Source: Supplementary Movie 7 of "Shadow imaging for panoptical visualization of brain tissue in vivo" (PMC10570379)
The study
The authors label the fluid between cells in living mouse brain tissue with a fluorescent dye that does not cross intact membranes, so that unlabelled cells appear as shadows, and read this out with ordinary confocal, light-sheet and 2-photon microscopes.

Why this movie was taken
It combines confocal shadow imaging with labelled microglia, the brain's resident immune cells, around a local laser injury. The tissue is a cultured hippocampal slice from a CX3CR1-EGFP mouse, in which microglia express EGFP (apparently the red-yellow-white colours). The extracellular dye is Alexa Fluor 594 (200 µM), apparently in inverted greyscale: dye-filled space dark, dye-excluding cell interiors bright. The lesion was made by focusing the laser on a 2.5 µm² region for 1 s. Single merged panel, 100 frames. The methods give one frame per 20 s and a 125 × 125 µm field for lesion series; no clock or scale bar is visible in the frames supplied. Whether the first frame precedes the lesion is not stated.

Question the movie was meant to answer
What do microglia and the surrounding tissue do after a local laser lesion, where, and over what time?

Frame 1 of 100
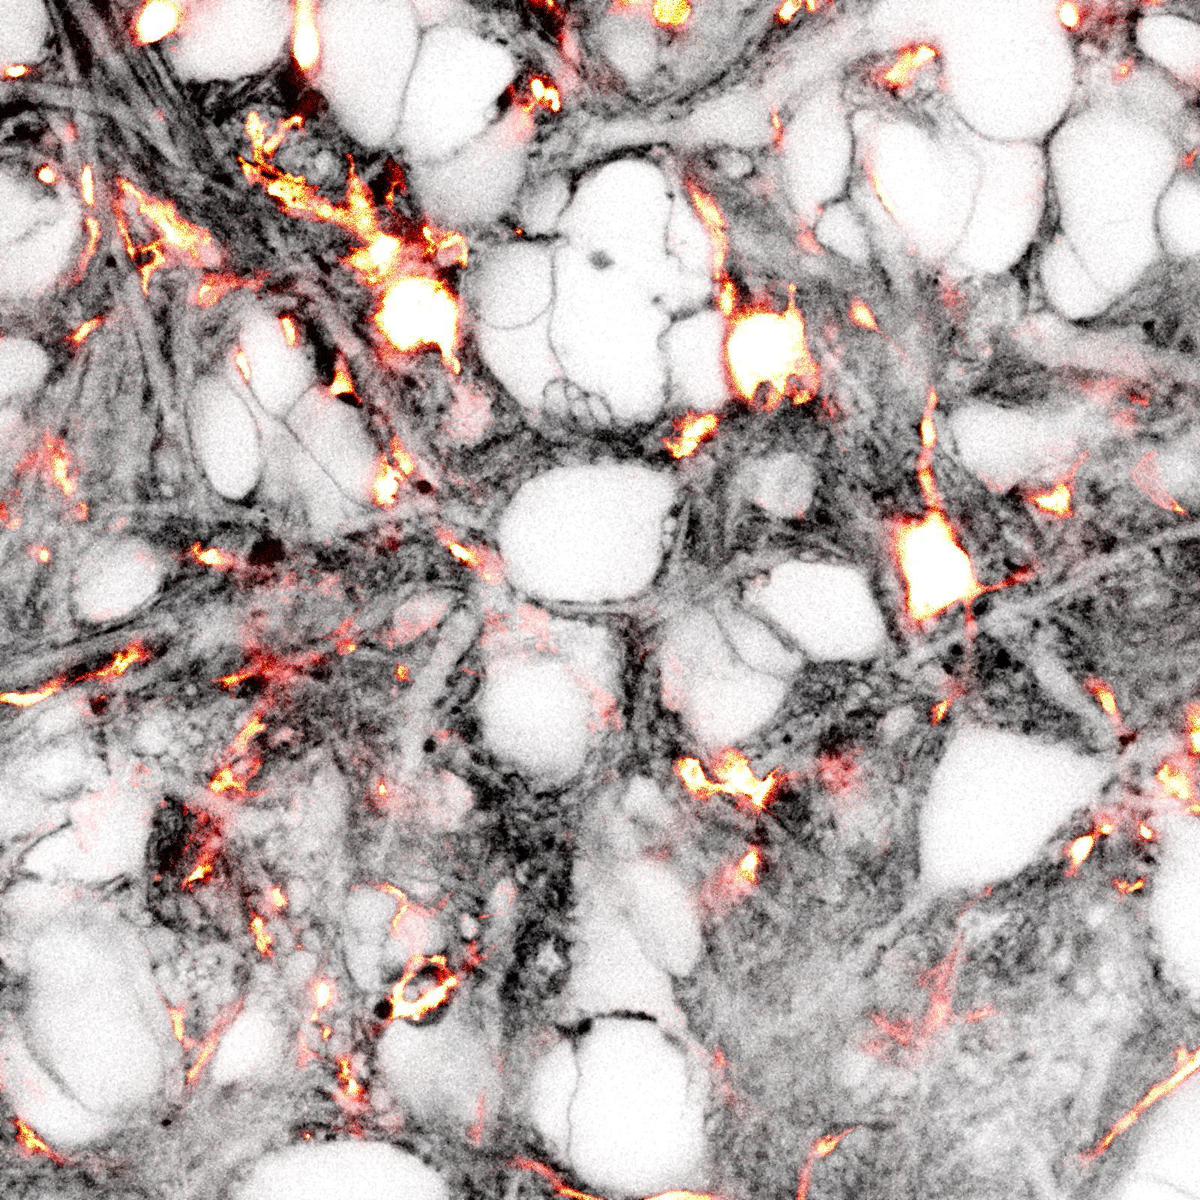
This is living hippocampal slice tissue, where neurons, glia and their processes share a thin, continuous extracellular space. Intact membranes keep Alexa Fluor 594 outside, so neighbouring cell bodies read as dye-free shapes separated by narrow clefts. Most of the large ones are probably neurons, including a tapering cell that looks pyramidal. Between them, axons and dendrites run as pale strands through neuropil whose fine membranes and fluid-filled gaps blur into intermediate signal.

EGFP marks the microglia. Three compact, bright somata lie in the plane, some extending processes between neurons; the many separate EGFP pieces are probably arms of these or other microglia crossing the optical section. One arm forms a ring around a small profile, which could be wrapping or the start of engulfment. In intact brain, microglia hold their somata fairly still while their arms survey the tissue. Injured cells release ATP, which is converted to ADP and attracts those arms through P2Y12 receptors.

The lesion tests whether that response occurs here, and whether damaged cells let dye in or swell and squeeze the extracellular space. For now, most cells exclude dye, and microglial arms point in varied directions without converging, so the tissue shows no clear focal response. The frame alone cannot say whether the laser has already fired.

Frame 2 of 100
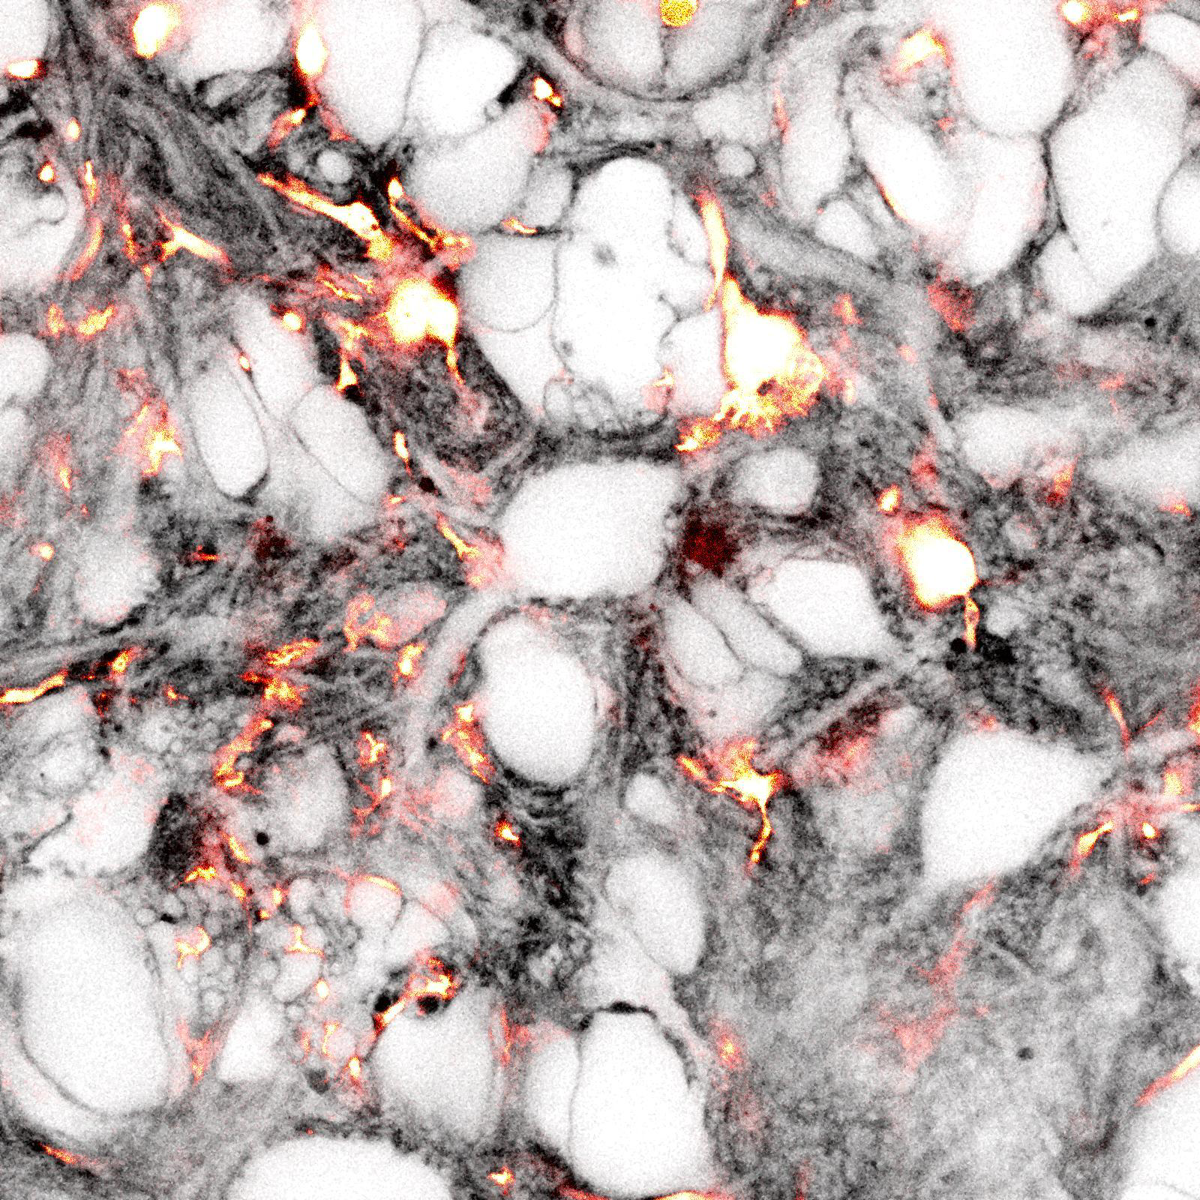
The laser injury has probably struck between these two frames. Neuropil that was intact between the central neurons is now a compact, dye-rich patch about 6 µm across, as expected if membranes there have ruptured and opened their space to Alexa Fluor 594. The patch also gives a dim signal in the EGFP channel without any microglial shape. Laser photodamage leaves an autofluorescent spot in mouse cortex (PMC6513965), so this is probably damaged tissue and not a microglial arm. The large neurons beside it still exclude the dye, so there is no mass membrane failure.

The microglial soma beside the large neuronal cluster now carries a frilled, lamella-like margin on the side facing the patch, which could be the first move of an injury response, built by actin as in other brain tissue. No arm has reached the patch. The other microglial differences are harder to trust: a second cell's branches have a new layout and a third no longer shows its long ascending arm, but neuronal outlines across the whole field changed at the same time. The optical section has probably shifted, so arms may have left or entered the plane and need not have grown or retracted. The ring of EGFP is now open, which weakens the engulfment reading.

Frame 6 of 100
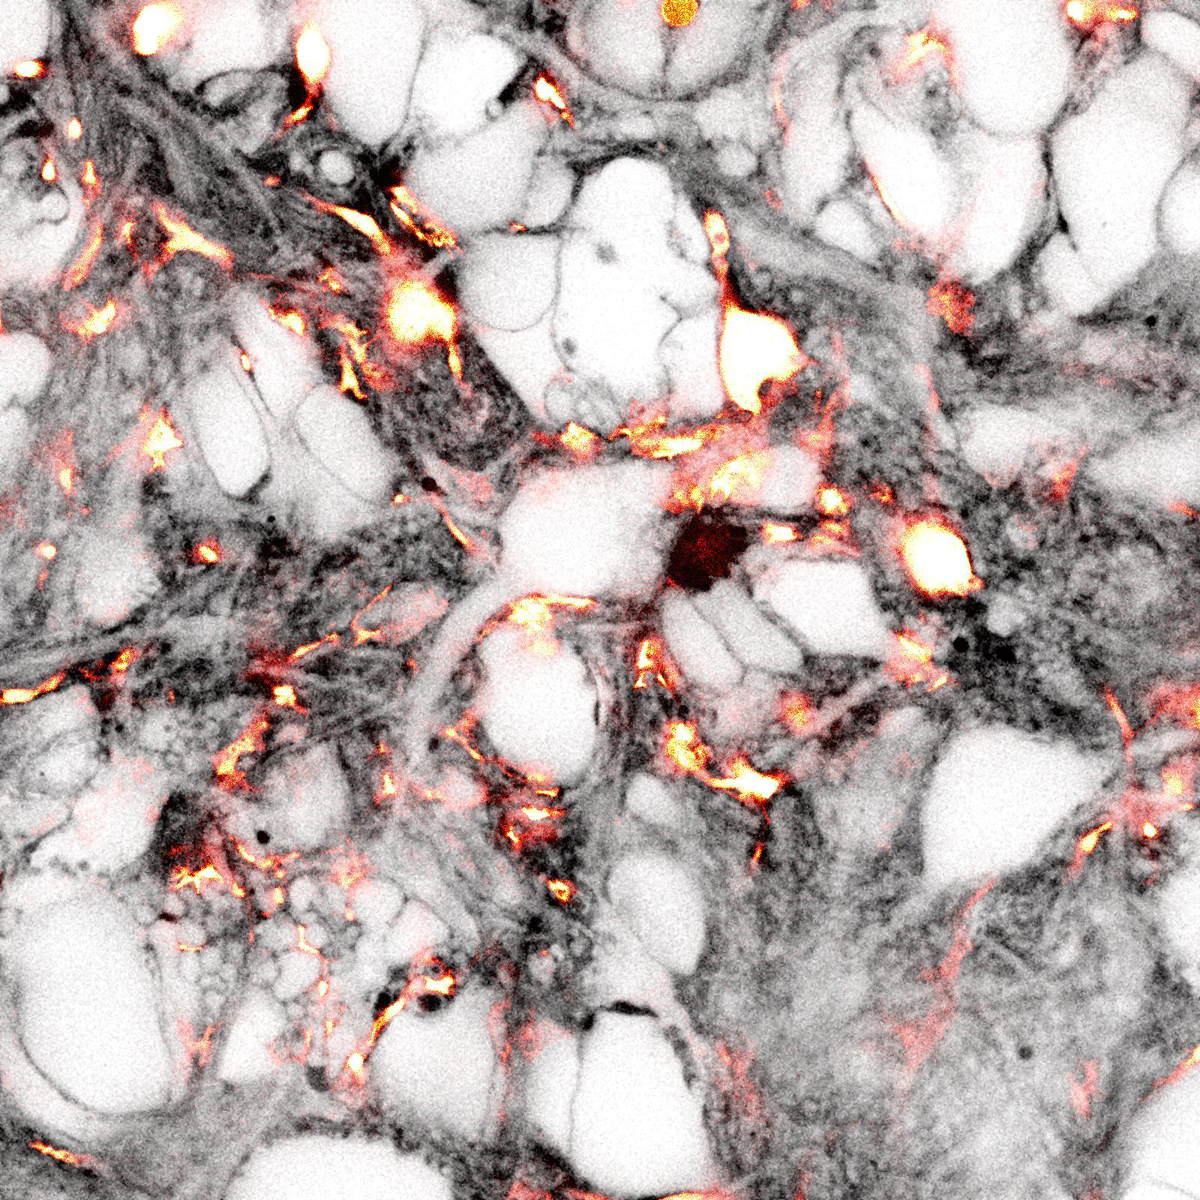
Microglia have switched from surveillance to a directed injury response, and their target identifies the dark patch between the central neurons as probably the lesion. Alexa Fluor 594 fills a darkening area there that grows from about 28 to 50 µm², as expected if membranes have ruptured and opened space to the dye. The neurons bordering it still exclude dye, so the damage remains local.

The frilled microglial margin has moved off its soma toward the lesion, leaving that side smoother. Another arm travels around the oval neuron below, squeezing along its surface, while further tips appear below and to the right. Somata and neuronal outlines hold still, so drift cannot explain this convergence. ATP/ADP acting on P2Y12 probably steers actin-driven extension, with arms withdrawing elsewhere on the same cell.

The tip around the oval neuron covers about 15 µm. At 20 s per frame that exceeds 10 µm per minute, well above the peak of about 5 µm per minute reported around laser injury in mouse cortex (PMC4424843). Its EGFP shows as separate pieces that appear one after another along the neuron, so part of this advance is probably an arm entering the optical section. No arm has clearly sealed the lesion.

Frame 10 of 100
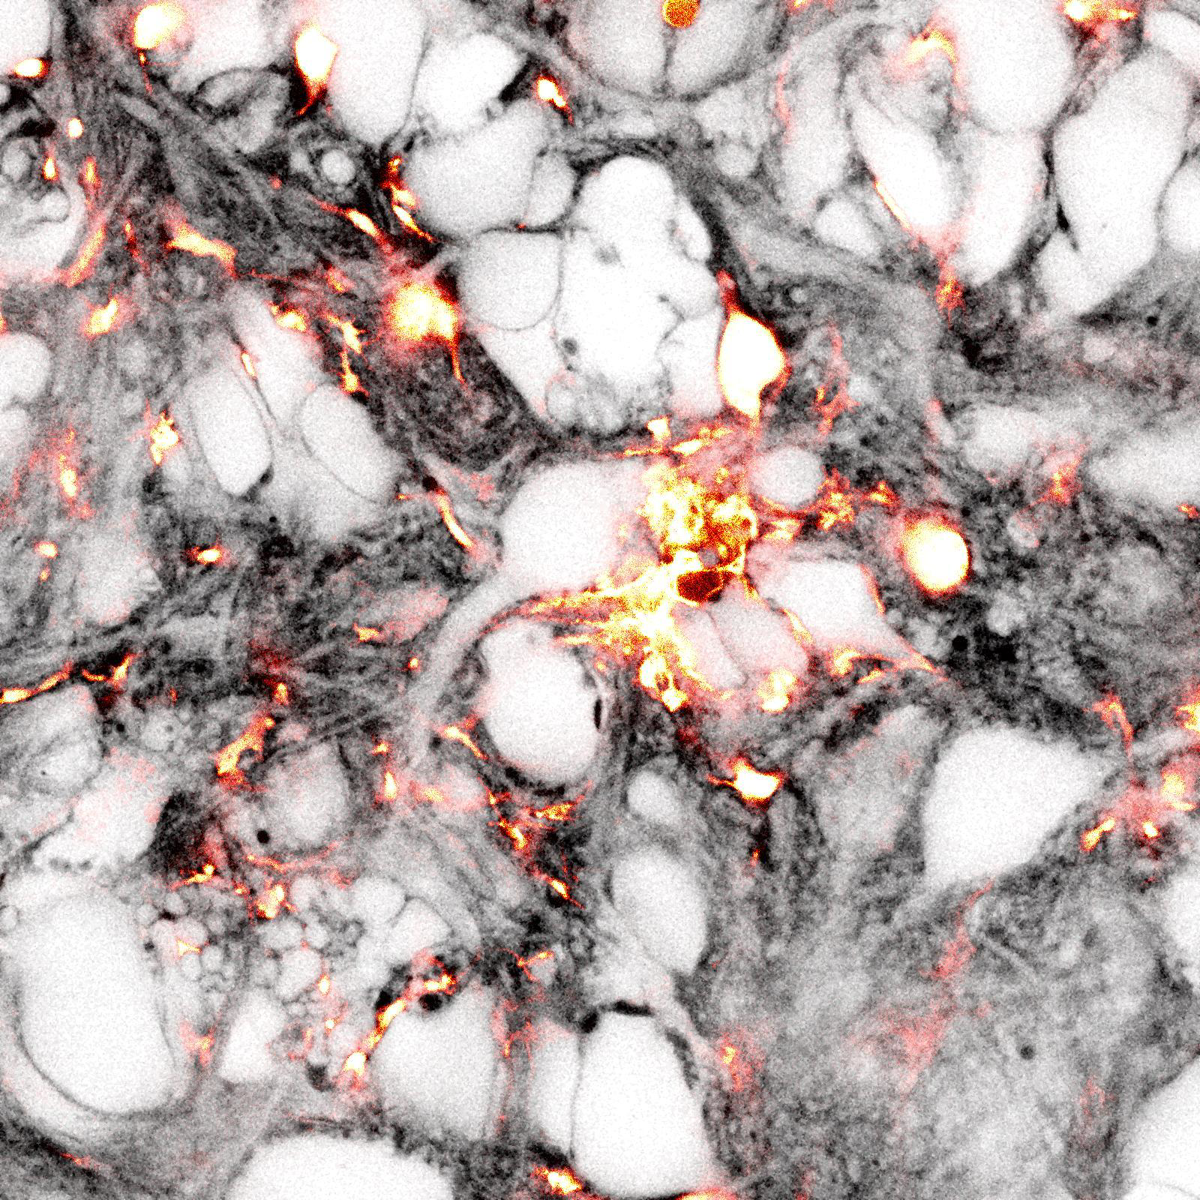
Microglial arms have reached the lesion and now enclose most of it, turning convergence into contact. The upper front advances as a broad, frilled sheet, most quickly at the end, while the arm around the oval neuron joins a strand from below and pushes into the lesion's lower-left edge. Together they leave a dye-rich pocket of roughly 5 by 3 µm, rimmed by EGFP beside a small enclosed profile, possibly debris. In living cortex, such arms are thought to shield healthy tissue from injury; this may be the same containment, but a seal or phagocytosis is not shown.

The somata stay in place, and the soma to the right loses its short tips and rounds up, so the cells probably redeploy membrane and actin into arms facing the damage. Bordering neurons still exclude dye.

The upper front covers about 6 µm in four intervals, or 4–5 µm per minute at 20 s per frame, close to the peak of about 4.8 µm per minute measured for microglial arms near laser injury in mouse cortex (PMC4424843).

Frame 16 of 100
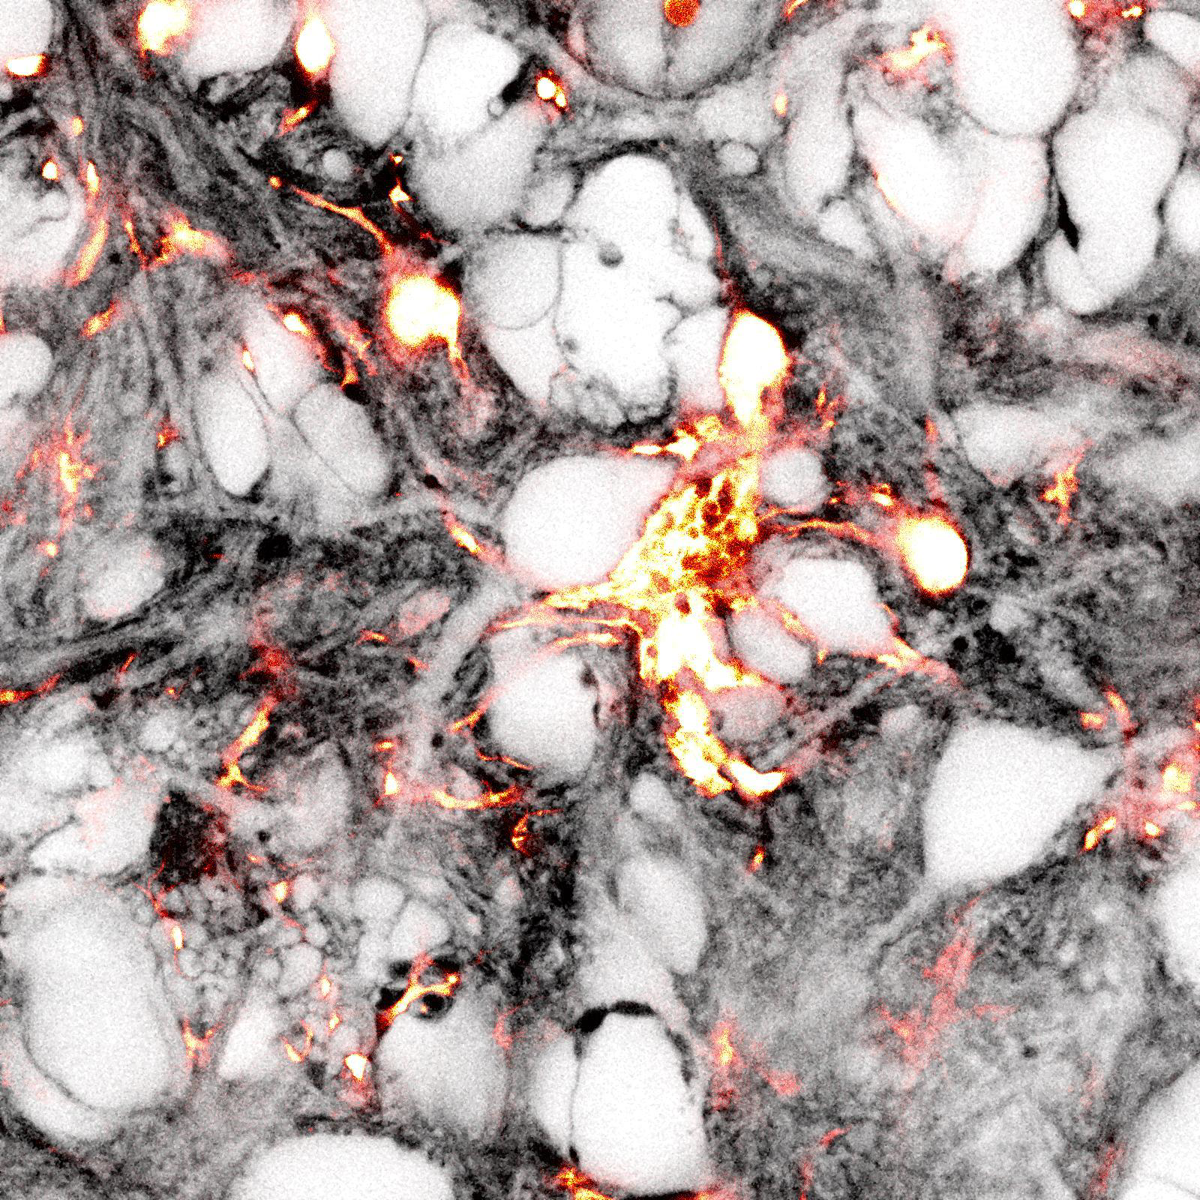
Microglia now close the pocket that was still open and consolidate their separate arms into one mass over the lesion. EGFP spreads across the dye-filled gap in about two intervals, roughly 40 s at 20 s per frame, probably as actin-driven sheets push inward and displace the extracellular fluid. The seal is not complete, because the upper part then becomes a lattice with rounded, dye-dark spaces. These could be gaps between interwoven arms or fluid-filled vacuoles inside them; one plane cannot separate these, so engulfment remains unproven.

The soma above now joins the mass through a thick stalk, the soma to the right through a thin arm, and a thick band runs from the lesion past the small cells below, so several microglia probably contribute. The lower band's 15 µm or so appears within two or three frames while distant neuronal outlines also change, so a focus shift probably revealed part of it. The somata hold position, and the large bordering neurons still exclude dye, so injury stays local.

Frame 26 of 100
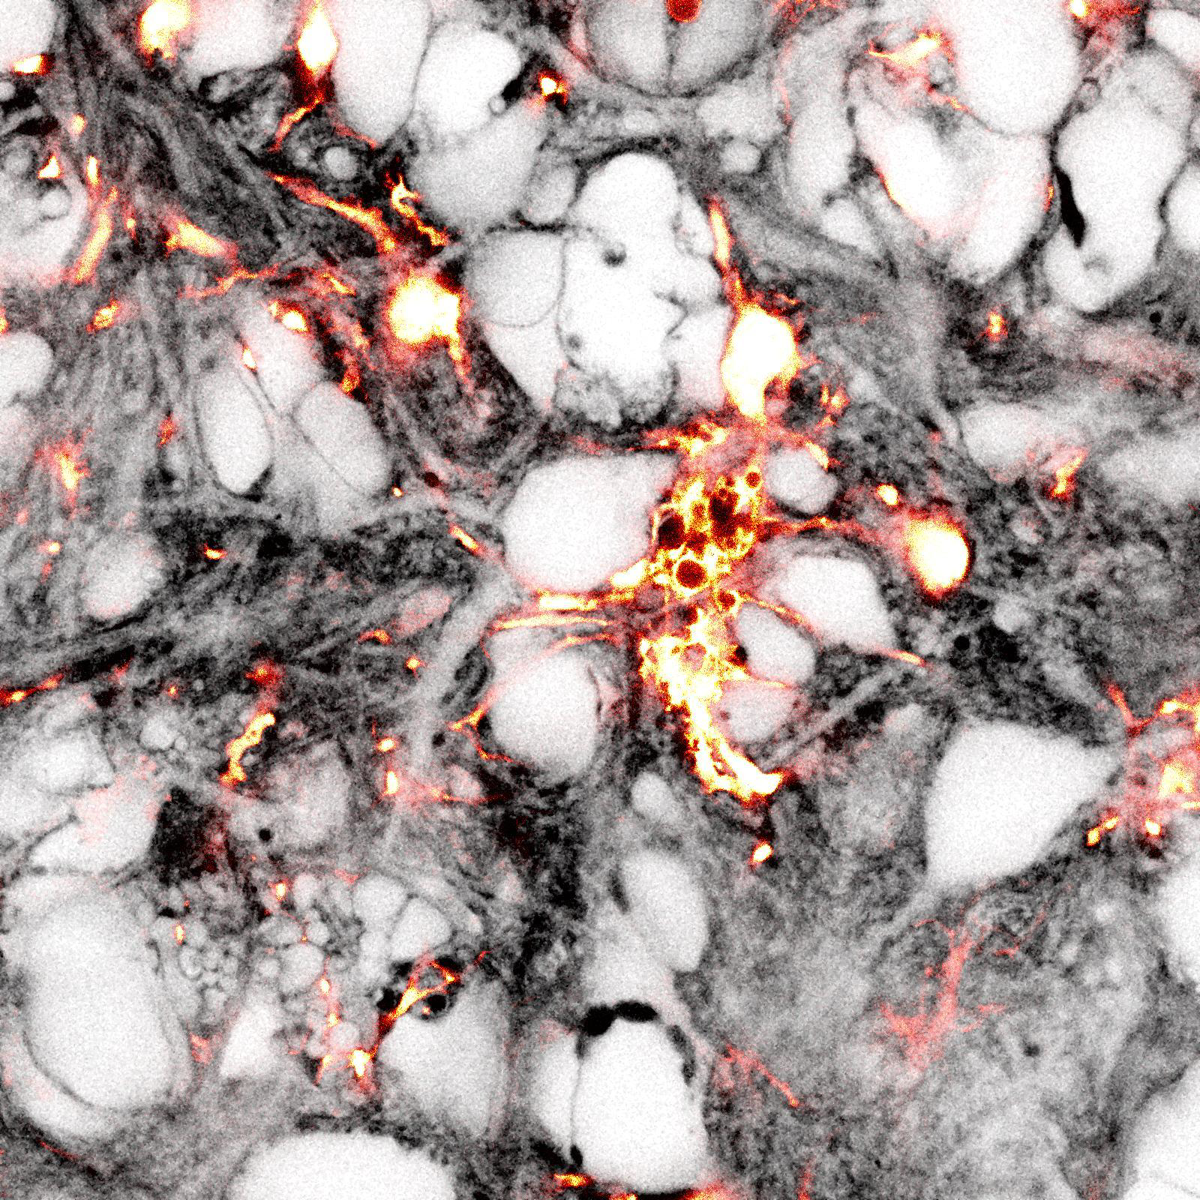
Microglia keep their mass on the lesion but hollow it out, so the fairly solid seal becomes a froth of EGFP walls around dye-rich spaces. In the upper part, small pores enlarge and regroup within a few frames into round spaces up to about 3 µm across, one with a complete EGFP rim. Their roundness now favours vacuoles over gaps between arms: membrane ruffles probably fold over and trap extracellular fluid, as in macropinocytosis, perhaps with debris. Dye inside shows only that each space is, or was, open to the outside, so uptake remains unproven.

The lower mass first broadens, then thins and gains smaller spaces, while the stalk from the soma above narrows early, probably as the cell redistributes cytoplasm or its arm leaves the plane. That soma also shows an arm pointing away from the lesion, and the upper-left microglia thickens arms not aimed at it, so recruitment is selective. Neighbouring neurons still exclude dye, with no visible spread of damage.

